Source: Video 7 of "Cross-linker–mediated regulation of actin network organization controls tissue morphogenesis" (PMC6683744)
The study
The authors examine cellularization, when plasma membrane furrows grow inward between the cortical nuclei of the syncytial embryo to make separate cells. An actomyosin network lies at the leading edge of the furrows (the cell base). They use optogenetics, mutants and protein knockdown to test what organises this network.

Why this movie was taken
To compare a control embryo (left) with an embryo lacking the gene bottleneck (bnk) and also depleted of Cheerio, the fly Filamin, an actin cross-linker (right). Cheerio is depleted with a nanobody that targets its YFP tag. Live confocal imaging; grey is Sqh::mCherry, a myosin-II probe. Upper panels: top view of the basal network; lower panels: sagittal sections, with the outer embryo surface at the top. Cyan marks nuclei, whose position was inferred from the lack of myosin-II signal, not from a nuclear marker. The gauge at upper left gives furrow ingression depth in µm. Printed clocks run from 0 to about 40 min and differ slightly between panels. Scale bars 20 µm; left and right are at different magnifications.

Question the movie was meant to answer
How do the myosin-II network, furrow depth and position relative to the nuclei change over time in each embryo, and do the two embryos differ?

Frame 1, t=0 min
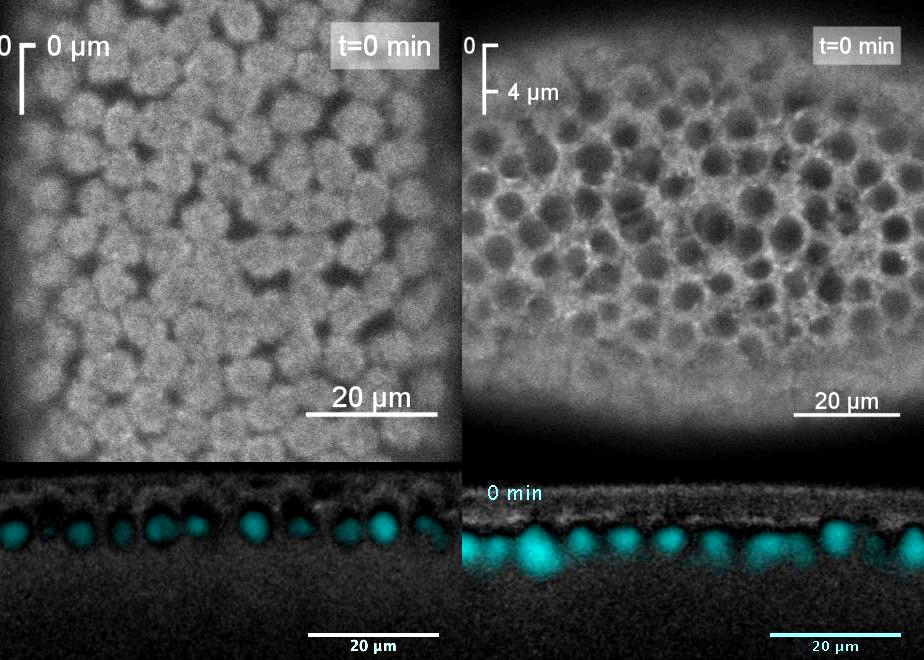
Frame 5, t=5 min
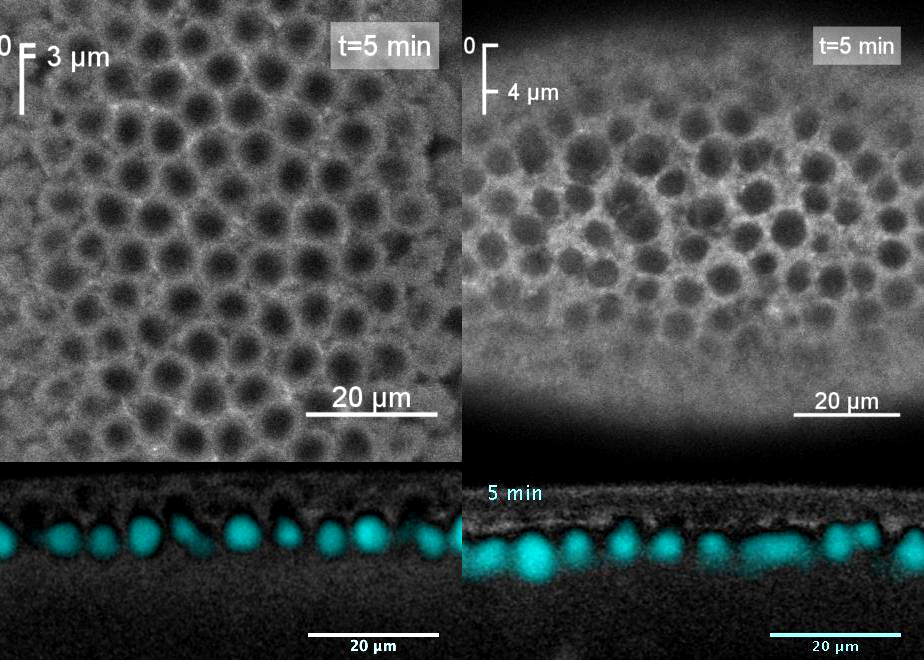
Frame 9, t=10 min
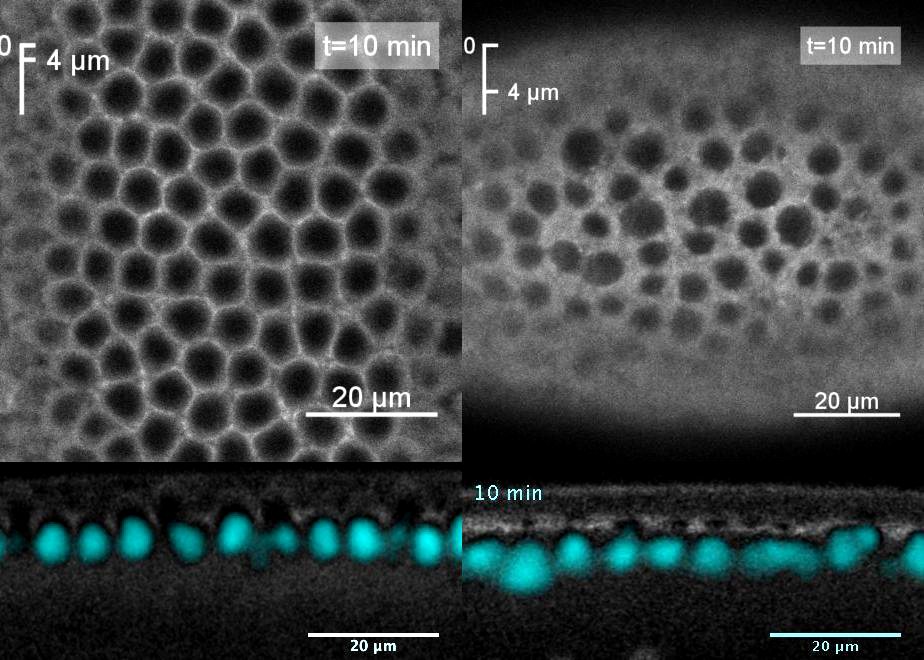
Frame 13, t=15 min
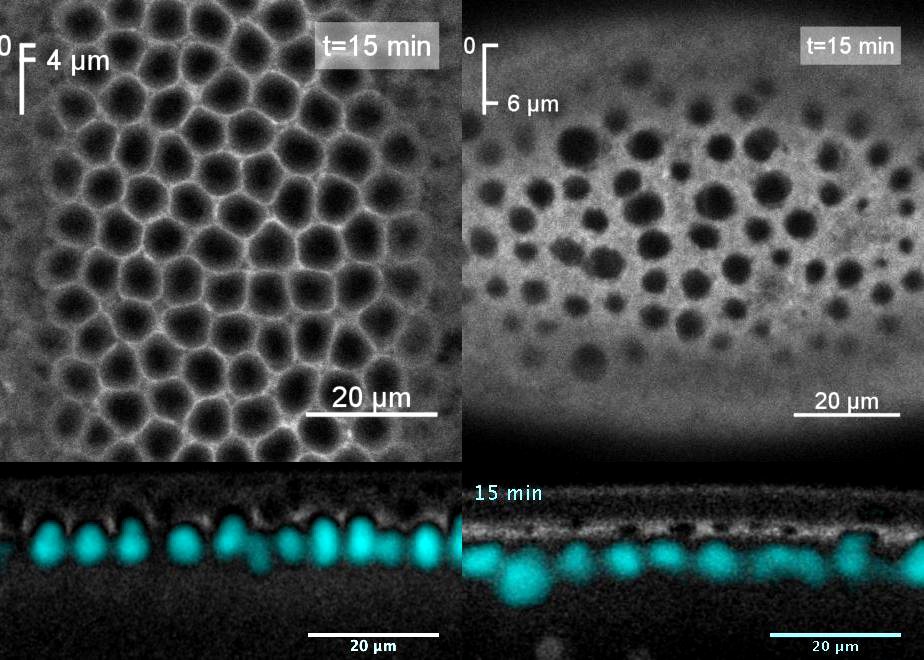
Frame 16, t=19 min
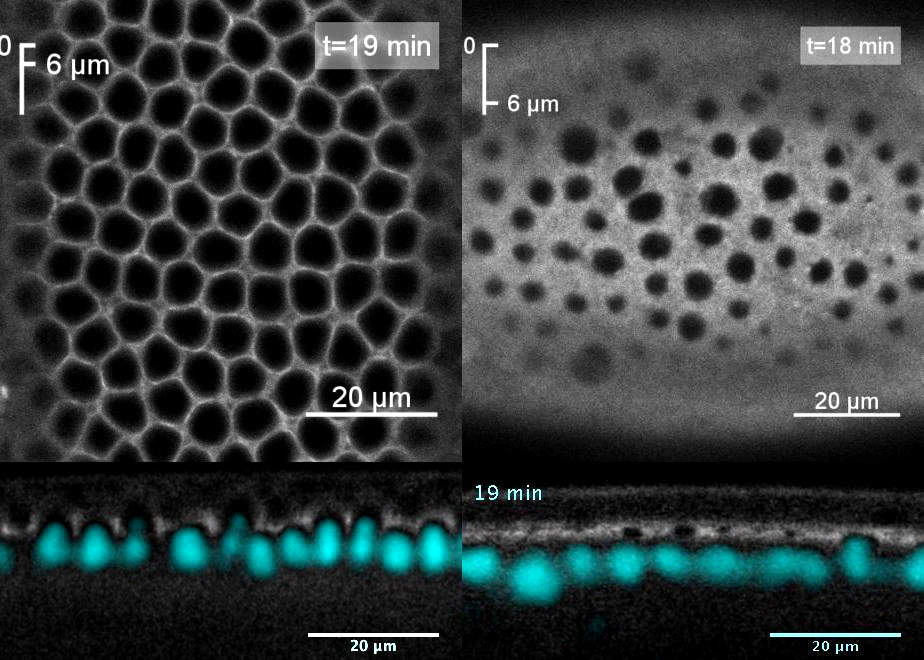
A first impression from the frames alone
The deficient network starts in a form resembling the late ring stage and has no visible polygonal stage. Seen: at 0 min and 4 µm the deficient embryo already has round, separate openings in a broad myosin-II field. The control at 4 µm has polygonal openings with thin shared edges, and takes on round openings in broad myosin only from about 24-41 min. The deficient openings lack the clear individual rims seen in the control. Inference: losing both proteins may not simply weaken the lattice. It may let the network enter an isotropic, ring-like state too early, or prevent edges from concentrating and carrying tension at all. The missing rims favour the second.

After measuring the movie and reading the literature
Double mutant embryo lacks the hexagonal network stage
A fly embryo lacking Bottleneck and depleted of Filamin shows no visible hexagonal myosin network at the base of its forming cells, only unevenly sized holes that shrink early, as the paper already reports; whether the holes lack normal rims cannot be settled at this movie's sharpness.

Three tests came out against the finding as written. First, the missing rims: only 6 of 545 scored openings in the double mutant carry a myosin rim, but the control blurred to the same edge sharpness gives 0 of 427. Rims therefore cannot decide between the reader's two readings. Second, the early network is not simply separate holes in a broad field: 64 of 273 neighbour pairs in frames 1-7 have borders under 1.3 µm, against 1 of 416 in the control at about 4 µm (frames 6, 8, 12). Third, the early openings are irregular, not round, and round up as they shrink (angularity 1.047 to 1.017), using an index that only weakly separates hexagons from circles.

What survives is the main sight. Normally the base of each forming cell is framed by a hexagonal myosin lattice, which later becomes separate contracting rings. In the embryo lacking Bottleneck and depleted of Filamin, no lattice is visible in 0 of 33 frames, 12 of which I inspected magnified. The control shows one clearly, although at 4 µm it is still filled at the corners and less polygonal than described. This is a judgement by eye; none of my metrics scores lattices well. The mutant openings are also unequal (area CV 0.30-0.44 in frames 1-17; control 0.06-0.18 in frames 6-24), and blur does not explain that (blurred control 0.09-0.14 in frames 12-28). The clocks are offset, with the control starting at 0 µm and the mutant at 4 µm, but the paper's 6 µm panels show the same difference.

The cause is not tested here. The paper shows an actin meshwork in each single mutant by STED, and reports that the double mutant constricts from the start and about twice as fast. Failed bundling of edges is the best account, but bundling and tension were not measured in the double mutant. Nuclear exclusion may shape the first openings; it does not explain their shrinking above nuclei that remain large.

The result is in the paper, in the text, Fig. 6 and the Video 7 legend, with genotypes checked in Fig. S5A. The review file says angularity could not be measured because the network was too disorganized. A related phenotype is published for GRAF (PMC8081525). Both single-mutant movies I opened also lack the lattice by eye. Nothing established remains as new: one double-mutant embryo was filmed here, and the only leftover idea, rimless constriction, fails its blur control.

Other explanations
1. Premature, ring-like state (about 15%). For: openings round up and shrink early; rims may be hidden by blur. Against: early outlines irregular, CV 0.30-0.44 in frames 1-17; but the control also reaches CV 0.29 at frame 32. Needs per-opening rims at equal sharpness; cannot be run on this file.
2. Nuclei excluding myosin. Not excluded for frames 1-10. Against as a whole explanation: openings shrink and some vanish while nuclei stay large beneath (supplied sheets). Nuclei are inferred from dark signal, so this is not independent; a nuclear marker is needed.
3. Resolution or focus. Explains the rim count fully at 0.5 µm blur (0/427). Does not explain size unevenness: blurred control CV 0.09-0.14 in frames 12-28.
4. Polygonal stage before filming. Cannot be excluded; less likely because the control lattice sharpens after 4 µm, within the mutant's filmed depth.
5. Clock offset. Real; the difference persists at 6 µm in Fig. 6G-I.

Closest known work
PMC6683744 (source paper, opened) is nearest: same genotype and movie, same missing hexagonal phase and premature constriction. Left over: no rim or shape score for the double mutant, and mine is not decisive. PMC8081525 (opened): GRAF (RhoGAP) depletion loses the early polygonal F-actin and gives premature, hyperconstricting rings; same kind of phenotype, different gene, and it cites bnk for the same loss. Schejter and Wieschaus 1993 and Reversi et al. 2014 are known only through citations in these papers. PMC4958320 and PMC4825652 were search hits, not opened. Nothing is left as a new established result.

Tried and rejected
Rim loss as evidence: withdrawn, because blurring the control by 0.5 µm abolishes its per-opening rims. The per-opening score is also insensitive: it drops many openings in tight lattices and finds few control rims except in frame 32. Thin-border fraction as a lattice score: rejected, since it is higher in the early double mutant than in the early control and in bnk too. Edge-to-corner ratio: depends on spacing and size; not used for tension. Angularity: weak calibration, raised by irregular outlines. Noise matching: contrast-to-noise already near equal (about 14.5), so uninformative. First segmentation run printed no numbers and the second timed out.

